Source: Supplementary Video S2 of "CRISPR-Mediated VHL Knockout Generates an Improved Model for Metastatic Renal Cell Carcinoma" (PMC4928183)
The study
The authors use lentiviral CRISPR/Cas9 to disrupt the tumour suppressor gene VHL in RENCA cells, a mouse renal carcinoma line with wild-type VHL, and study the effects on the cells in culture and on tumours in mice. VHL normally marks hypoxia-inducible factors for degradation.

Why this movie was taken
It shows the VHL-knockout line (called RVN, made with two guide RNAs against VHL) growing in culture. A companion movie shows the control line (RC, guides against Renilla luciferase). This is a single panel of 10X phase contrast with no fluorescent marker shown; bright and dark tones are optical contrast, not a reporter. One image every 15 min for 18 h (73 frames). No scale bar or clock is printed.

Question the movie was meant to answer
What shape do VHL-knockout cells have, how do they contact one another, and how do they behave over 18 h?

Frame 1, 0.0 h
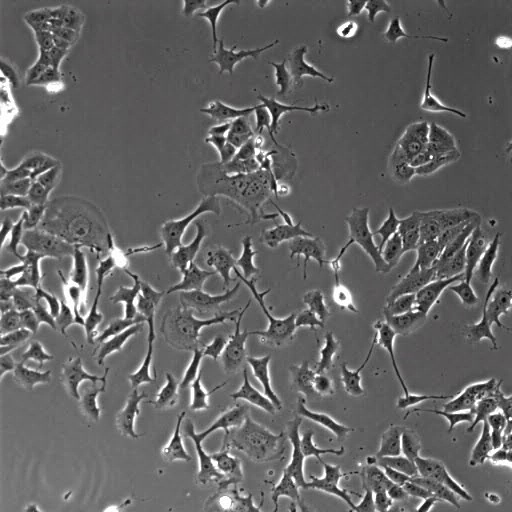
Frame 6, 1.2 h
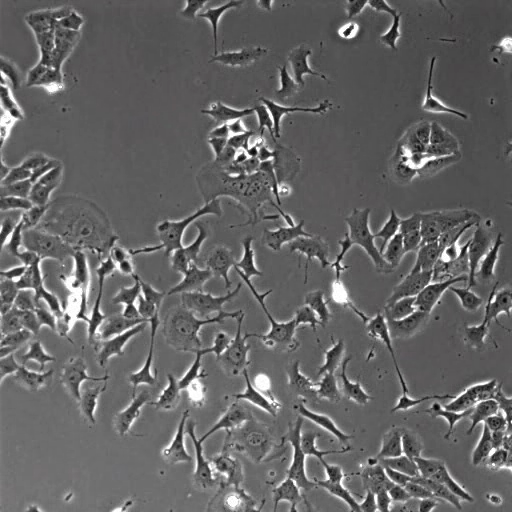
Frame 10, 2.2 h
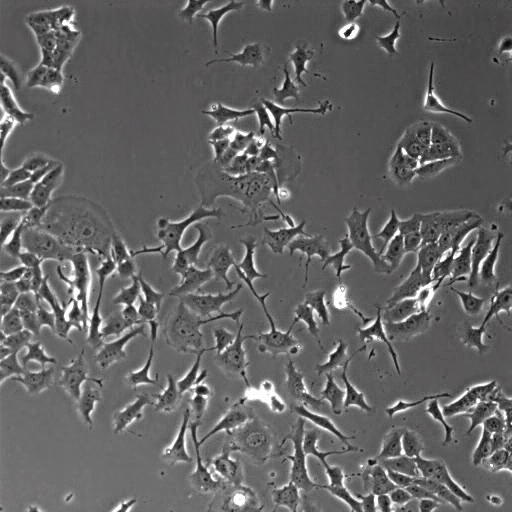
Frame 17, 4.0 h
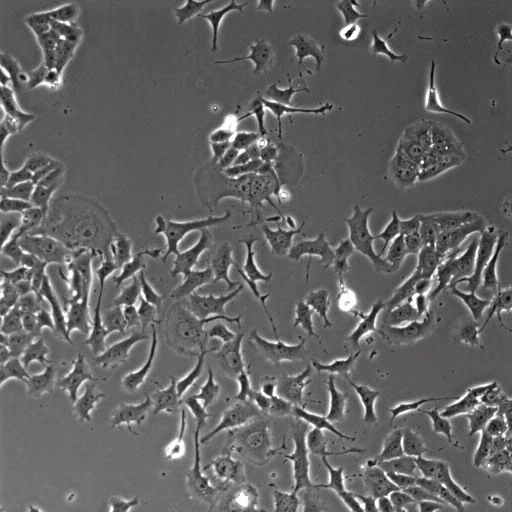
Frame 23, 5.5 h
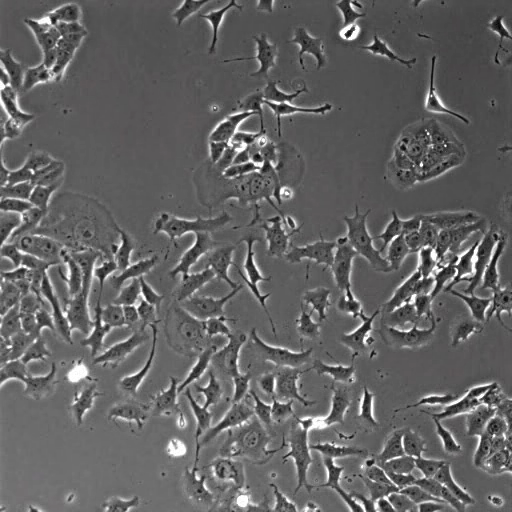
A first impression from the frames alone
Spindle and island forms look inherited through division and rarely interconvert. In the frames, probable divisions in the small island (8.0-8.5 h, 10-12 h) give cells that rejoin a closed sheet, while most probable daughters of spindles respread as spindles, within one dish and medium. With the possible exception at the right-edge cluster, no clear switch is seen. The background offers only one genotype. Inference: the line may be a mosaic of edited and unedited or in-frame cells, or VHL loss may permit two self-sustaining states, with contact maintaining the epithelial one. These explanations predict different genotypes.

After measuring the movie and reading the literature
Tight and spindly cells coexist in one knockout line
In one dish of kidney cancer cells treated to remove the VHL gene, a tight island stays closed through three cell divisions among spindly neighbours, but four of six cell groups checked loosen or tighten within 18 hours, and whether either shape is inherited cannot be told from this movie.

The tests that would decide this are absent: the movie has no genotype, HIF or E-cadherin signal, follows about one generation, and cannot separate lineage from neighbourhood. What follows is about appearance only.

RENCA cells normally grow as cobblestone islands; after VHL is targeted, most become spindly and separate. The first reader noted islands persisting among spindles and proposed that each form is inherited and rarely changes.

The coexistence is real. One small island stays closed for 18 h and looks like control islands. In 3 of 3 rounding events its cells stay in the sheet, with both daughters clear in two. In galleries of 25 further events, eleven have spindle or multipolar mothers and similar daughters. Altogether 14 of 17 scoreable events have daughters like the mother, while 11 of 28 could not be scored. I saw no single cell go from closed island to free spindle or back, which favours the first reader.

Other results go against stable, separate forms. In 3 of 17 events the form changes: a flat disc-shaped cell gives slender daughters, a smooth two-cell dome becomes a ragged edge, and a broad cell gives slender daughters. Four of six cell groups change compactness; two stay compact. Drift, repeats and brightness do not explain this.

Likeness of mother and daughter is weak evidence of inheritance, because daughters are born in the same place with the same neighbours, and the three compact events come from one island.

An editing mosaic is possible: RVN is a two-guide line with no listed clonal derivation, retaining VHL at 0.135 and E-cadherin at 0.347 of control, and VHL re-expression restores epithelial shape. But clonal knockouts also retain faint bands, and unedited cells given hypoxia mimetics show clusters beside spindles, so a mosaic is not needed. Density alone is not sufficient either, since the island and spindles share the same open space. I prefer contact, position and variable response, with or without a mosaic; this is inference.

The passages and figures opened do not describe the islands or lineage. Clonally stable epithelial-mesenchymal ratios are in print for a breast line (PMC5356442), and mixed VHL-positive and VHL-null RENCA cells were studied by the same group (PMC10110583). What remains is a small caution that this one knockout movie contains control-like islands.

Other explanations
Exclusive shares, summing to 100 percent.
1. Editing mosaic alone fixes shape: 10 percent. For: line without listed clonal derivation, residual VHL, control-like island. Against: mixture in unedited, drug-treated cells; form changes in 4 of 6 groups.
2. Two self-sustaining states in VHL-null cells: 10 percent. For: 14 of 17 daughters like mothers; 0 strict switches seen; clonal knockouts retain E-cadherin. Against: loosening and resealing within hours; one generation; neighbourhood not separated.
3. Contact, position and variable response to HIF, no mosaic: 40 percent. For: checks. Against: open space holds both the closed island and spindles, so density alone is not enough.
4. Mosaic plus contact: 30 percent. For: both sets of evidence above. Against: no genotype.
5. Pre-existing variety in parental cells: 10 percent. For: control movie has flat large cells and pointed edge cells. Against: few free spindles there.
Imaging artefact does not explain the coexistence.

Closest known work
Nearest opened: PMC5356442 (passages): barcoded MDA-MB-157 breast cancer clones keep their own epithelial-to-mesenchymal ratio, heritability 0.89. Same: clonal memory of form. Differs: sorting over weeks, no VHL. Also opened, PMC10110583 (passages): same group, RC model; deliberately mixed VHL-positive and single-cell-cloned VHL-knockout cells, with periostin pushing wild-type cells toward EMT. Same: VHL heterogeneity and shape. Differs: engineered mix, no inheritance through division; its paracrine effect would predict that unedited cells in RVN drift toward spindle, which counts against a mosaic island.
Search listing only: PMC6617164 (sorted PMC42-LA states each restore the mix), PMC5240554 (prostate clones differ in spontaneous EMT), PMC5999218 (clonal heterogeneity confounds CRISPR work).
Left as new: only the description that this RVN movie contains closed islands that persist through 3 of 3 divisions.

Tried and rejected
Whole-field shape statistics: the mask fused most of the knockout field, so solidity was not compared between lines. An uncropped island mask joined the island to the spindle above, and the three control-island masks mostly touched their crop edges, so only the visual likeness to control islands is kept. The tracker does not separate mitosis from death or debris, so no division rate is given. Apparent island merger at frame 73 was a mask error. Literature search on shape memory through division gave nothing relevant. My first draft said the first reader's 'rare interconversion' fails; I narrowed this because no strict island-to-spindle switch was seen.

